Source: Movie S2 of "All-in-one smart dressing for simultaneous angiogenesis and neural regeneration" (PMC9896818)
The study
The authors make a light-crosslinked hydrogel wound dressing carrying cobalt-releasing particles (VZ: vanadium dioxide with the metal-organic framework ZIF-67), the chemokine CXCL12 and two plant compounds, ligustroflavone (Lig) and ginsenoside Rg1. They test its effects on cultured cells and on skin wounds in rats.

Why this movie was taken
It is part of the tests of whether the components change rat bone marrow-derived mesenchymal stem cells towards a neural type. The cells here were cultured for 7 days with VZ, Lig and Rg1 (labelled VZ/RL); Movie S1 is the control. Cells were loaded with the calcium dye Fluo-4 AM (green, brighter when calcium rises) and imaged by confocal microscopy; the grey background appears to be a transmitted-light image. Single panel. KCl (4.1 mg/mL) was added to excite the cells once the signal had stabilised; the methods give one image every 10 s for 3 min. The file has 13 frames, so its exact time span, and the frame at which KCl was added, are uncertain. No clock or scale bar.

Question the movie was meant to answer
Does calcium signal in these treated cells change with KCl stimulation, and if so, when and in which cells?

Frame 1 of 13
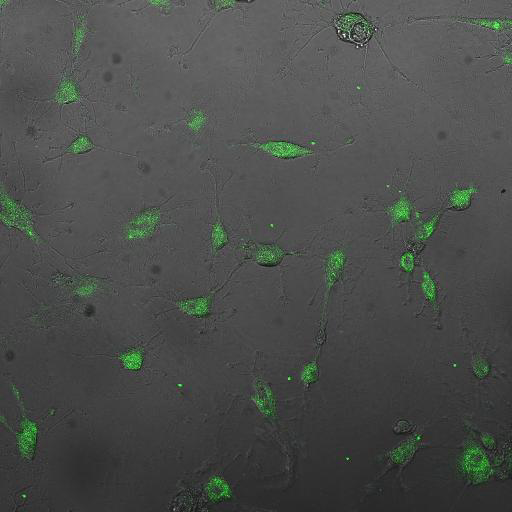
These are mesenchymal stem cells after seven days with VZ, Lig and Rg1, and many have compact bodies with thin, sometimes branched processes, unlike the broad, flat form usual for these cells. The shape fits a neural-like change but is weak evidence for it: untreated cells in the companion control movie carry similar processes, and other groups have argued that stem cells can look neuron-like simply by retracting (discussed in PMC8187441). The KCl challenge asks for function. At about 55 mM, added potassium collapses the gradient that holds the membrane negative and so depolarises the cell. If the cell has voltage-gated calcium channels, they open, calcium enters and Fluo-4 brightens; a cell with few such channels should respond weakly.

At this moment nearly all cell bodies carry moderate Fluo-4 signal, so they have taken up the dye and cleaved it with their esterases, and most are probably alive with intact membranes. The thin processes are mostly dim, as expected where there is little cytoplasm. Cells differ in brightness, and a few show a ring around a darker centre, but Fluo-4 intensity also depends on loading and cell thickness, so these differences do not rank calcium levels. One rounded, granular cell with radiating processes may be stressed. This is probably the resting baseline, although the time of KCl addition is unknown; each cell must be compared with itself.

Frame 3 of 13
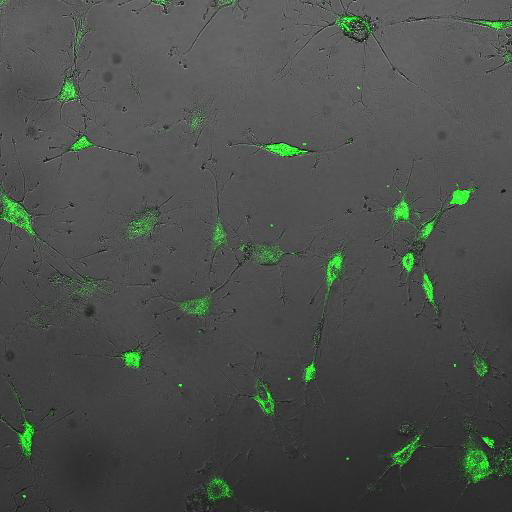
Most of the cells raise their Fluo-4 signal in a single step, after a steady baseline through frame 2; about two thirds gain more than a quarter. This probably marks the arrival of KCl, because loose debris near the lower centre is swept away in the same step, with depolarisation letting calcium in through voltage-gated channels and perhaps store release adding to it. The large cell at the left edge and the rounded, granular cell at the top roughly double, as do several compact and process-bearing cells; the clustered cells and the spindle-shaped cell also rise strongly. The pair joined by a process near the centre gains little, the broad oval cell dips slightly, and the flattest cells dim clearly. Body shape therefore does not simply predict response, and the granular cell, which looked stressed, is clearly responsive.

The size of the rise is uncertain, because many bodies narrow and the processes sharpen at the same moment. Added KCl could make the medium hypertonic, shrinking cells and concentrating the dye, while a small focal shift would look similar. Loose bright specks keep their size and brightness, which argues against a gain increase and against a large focal shift. Whether the signal later decays should help separate these explanations.

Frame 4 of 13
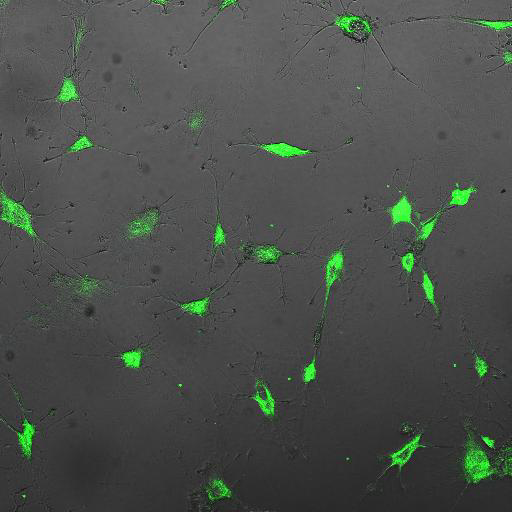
The calcium rise is still recruiting cells, so the response is staggered rather than a single synchronous step. The two cells joined by a process near the centre, nearly level before, now brighten strongly, as does the small tapered cell beside them; they were late rather than unresponsive. The star-shaped cell in the cluster makes one of the largest gains, from about 1.4 to 2.5 times its baseline, its signal filling the body and reaching into a process toward its neighbour. The large cell at the left edge adds more to a signal that had already doubled, while the broad oval cell and the thin, flat cell recover from their dip and pass their baselines.

Many of the late cells lie in a patch from the centre toward the left, with early responders on both sides of it, which argues against a simple front of KCl sweeping across the dish. Differences in channel number or in secondary store release could set the delay, though uneven mixing remains possible. In the star-shaped cell the bright area expands beyond its baseline size, which shrinkage concentrating the dye would not produce. The central pair also sharpens and narrows, however, so shrinkage or refocusing may account for part of its gain. No cell clearly recovers yet.

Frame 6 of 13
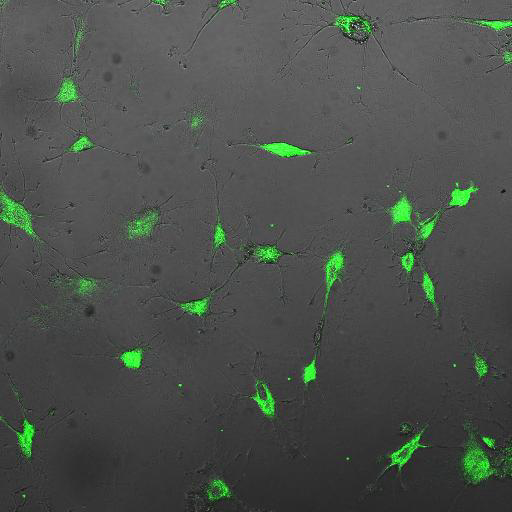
The calcium response reaches its peak and begins to turn: the population is highest at frame 5, at about twice baseline, and most cells have peaked or started to fall by this frame while a few still rise. The spindle-shaped cell and the isolated compact cell stay at their height, and the small cell at the lower end of the long linked pair fills in further. The triangular cell at upper left, the granular cell, the slender cells of the cluster and the small cell near the right edge lose some signal, and the star-shaped cell weakens, mostly at its margins. The thin, flat cell at left, by contrast, is a late responder, climbing from about 1.2 to nearly 1.8 times its baseline since frame 4.

Potassium that stays in the medium should keep cells depolarised, so the hold near peak probably reflects continuing calcium entry balanced by pumps and exchangers. The cells that fade may have channels that inactivate sooner, or clear calcium faster. Opposite changes among cells argue against bleaching alone, but slight refocusing could contribute. The brightest cells look near saturation, which could hide changes in them. The declines are small, and no cell has clearly returned to baseline.

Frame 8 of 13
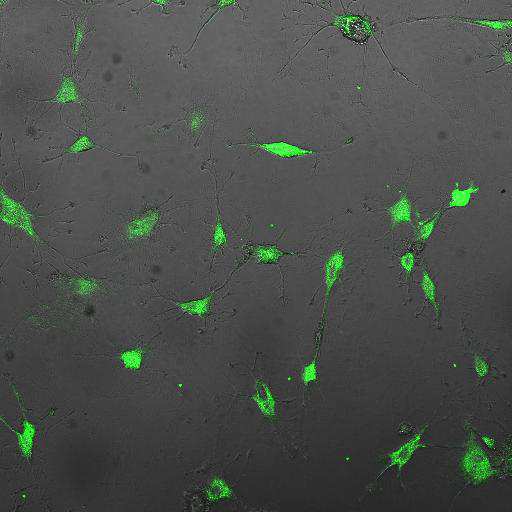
The cells are moving from their peak into a slow, partial decline, so calcium clearance now probably outpaces entry in many of them. The star-shaped cell at the left of the cluster fades clearly, losing its solid fill over two successive frames, and the slender cell at the cluster's lower end, the process-bearing cell at lower right and the granular cell fall by a similar fraction, about a fifth to a quarter. The small cell of the long linked pair and the spindle-shaped cell dim only modestly. The compact cell at the cluster's upper right holds its maximum, though near saturation could hide a fall. The broad oval cell does not fade.

If potassium remains high, inactivating calcium channels together with pumps and exchangers would produce this uneven sag without repolarisation. Some bodies, such as the triangular cell at upper left, are also widening again, and the processes have lost a little of their sharpness, so volume recovery or slow refocusing may contribute. Bleaching or dye loss could add to the fall, but cannot alone explain cells that hold or rise. Most responders remain well above baseline, and the decline is far slower than the rise.

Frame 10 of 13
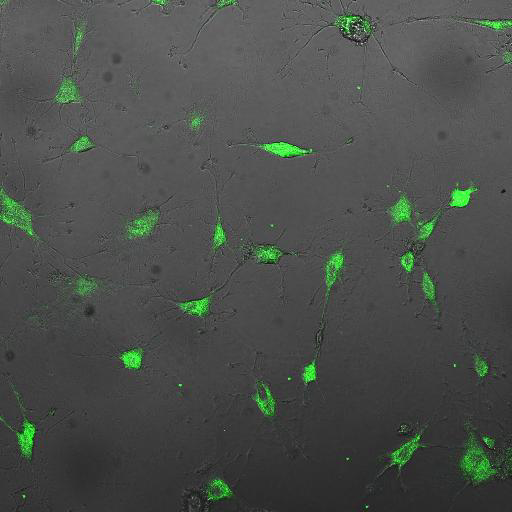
The cells continue the same slow, uneven fall in calcium signal, with no second rise or repeated spiking. The slender cell at the cluster's lower end has gone furthest: it has lost most of its rise and sits only about a tenth above its starting signal. The star-shaped cell and its slender neighbour in the cluster become grainier and dimmer, and the thin, flat cell at left, a late responder, now falls as well. The isolated compact cell and the small cell of the long linked pair, which had held a nearly solid fill, lose a little too. The compact cell at the cluster's upper right begins to slip, and the spindle-shaped cell declines slightly, although near saturation may conceal part of both falls.

A single rise followed by this sag fits sustained depolarisation: some calcium channels inactivate while pumps and exchangers remove calcium, leaving a residual entry that probably differs among cells. It gives no sign of repetitive firing, although images seconds apart would miss brief spikes. The broad oval cell, a late and weak responder, stays at its highest level, so uniform bleaching does not easily explain the losses elsewhere. Process shapes stay stable, giving no sign of acute retraction.

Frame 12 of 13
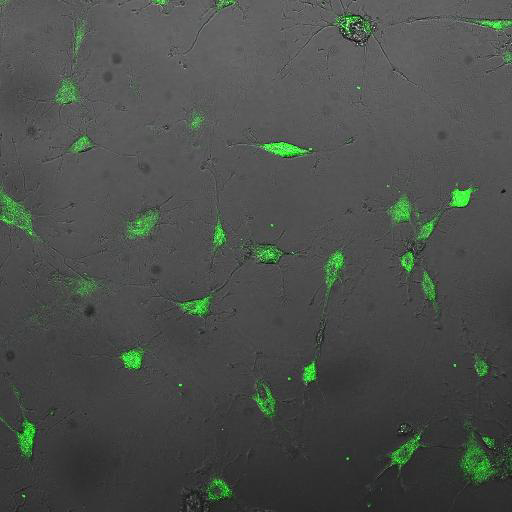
The cells are still easing down from the KCl response, and the change is now small. The spindle-shaped cell turns slightly grainier by this frame, so its earlier apparent hold may partly have been saturation hiding a fall. The compact cell at the cluster's upper right slips a little but stays almost solidly filled. The star-shaped cell dims a little further, as does the thin, flat cell at left, while the central pair falls only slightly and the broad oval cell does not fall.

Slow clearance against a reduced calcium entry would probably give this tail. Bleaching or dye loss may add to it, but the steady oval cell limits how much. The cells retain Fluo-4 and their processes stay in place, which argues against widespread membrane rupture after depolarisation. Recovery is now very uneven: the slender cell at the cluster's lower end, which responded strongly, is back within about a tenth of its baseline, while most other strong responders remain well above theirs. No second rise appears. Such a sustained response fits depolarisation-driven entry, but does not by itself establish neuronal identity.

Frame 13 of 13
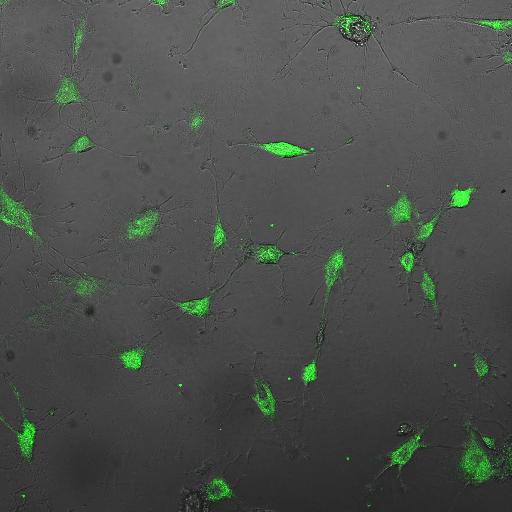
The cells hold their late, partly declined calcium state to the end of the movie, with no new responders and no second rise. The compact cell at the cluster's upper right slips a few per cent yet remains, at about twice its baseline, one of the least recovered cells, and the spindle-shaped cell also stays bright. The small cell of the long linked pair and the rest of the cluster differ from the previous frame by no more than flicker. Residual calcium entry and removal are probably near balance, although so short an interval could hide a continuing slow fall.

Across the movie, most cells respond around frame 3, others join over the next frames, and the signal then sags unevenly, so that a typical responder has lost about half of its rise. Body breadth does not predict the response: the large cells at the left edge and lower right rise at least twofold, while the broad oval cell and the flattest cells respond weakly, late or not at all. This fits depolarisation opening calcium channels in many cells, but shrinkage or refocusing at onset makes the size of the rise uncertain. Untreated cells in the control movie also brighten in one step, though usually less, so the response is not conferred by treatment alone; a calcium-channel blocker would test the route of entry.

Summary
High potassium depolarises cells, and voltage-gated calcium channels, where present, then admit calcium that brightens Fluo-4. Pumps and exchangers remove it. Here the stem cells hold a steady signal through frame 2, and about two thirds brighten in one step at frame 3, when loose debris is also swept away, so KCl probably arrived between these frames. More join at frames 4 and 5. A typical cell peaks at frame 5 at about twice its baseline, then declines unevenly to about 1.5 times baseline at frame 13, losing roughly half its rise. If frames are 10 s apart, which is unconfirmed, the onset falls near 20 s, the peak near 40 s and the end near 120 s. No repeated spiking appears.

Recovery differs widely. The slender cell at the cluster's lower end returns almost to baseline, the star-shaped cell loses about three quarters of its rise, and the compact cell at the cluster's upper right stays near twice its baseline. Many bodies also narrow at onset and partly widen later, so volume change or refocusing may contribute to both the rise and the decline.

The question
Yes, the Fluo-4 signal changes, beginning at frame 3. Of 28 cells or cell groups followed, 23 are more than a quarter above baseline by frame 4. The process-bearing cell at lower right, the granular cell at the top, the small cell near the right edge, the linked pair, the cluster and the large cell at the left edge all respond clearly, so compact shape is not required. The broad oval cell rises late and weakly, and the round and elongated cells at upper left do not clearly respond.

The control movie shows the same kind of event: untreated cells brighten in one step at frame 2, narrow and then sag. With the same measurement, about two thirds of control cells rise by more than a quarter, with a typical peak near 1.4 times baseline, against nearly all treated cells and about twofold. A stronger response after treatment is therefore suggested, but it rests on one field each, a single control baseline frame and saturating cells. Voltage-gated entry is plausible but untested. A review reports functional L-type channels in about 15% of undifferentiated human marrow stem cells, with a similar finding in rat (PMC6669004), so many responders here, and in the control, would need more channels than that or another route.

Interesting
First, many bodies narrow at onset, such as the spindle-shaped cell and the triangular cell at upper left, which loses about 40% of its area and regains it by the end. Control cells narrow too. Hypertonic shrinkage with volume recovery, or actomyosin contraction, could do this. Refocusing could add to it, though stationary bright specks keep their size. Confidence is high for the change, low for its cause. Z-stacks, isotonic KCl, a mannitol control and blebbistatin would separate these.

Second, the round and elongated cells at upper left lose about half their signal at frame 3 and then recover slowly; the thin, flat cell dips only at frame 3 before a late rise that peaks at frame 7. Some control cells also dim at onset. In non-excitable cells, depolarisation can reduce calcium entry by weakening its driving force, but a focus or volume change is at least as likely. Confidence is moderate for the dip, low for its cause. A ratiometric dye with volume imaging would test it.

Third, in the cluster, the compact cell at upper right reaches its maximum only around frame 8 and stays bright, while its touching slender neighbour peaks at frame 5 and fades. They may differ in channel inactivation or calcium clearance and be weakly coupled. Confidence is moderate, since saturation hides detail. Lower gain, nifedipine, dye-coupling tests and marker staining of the same cells would help.

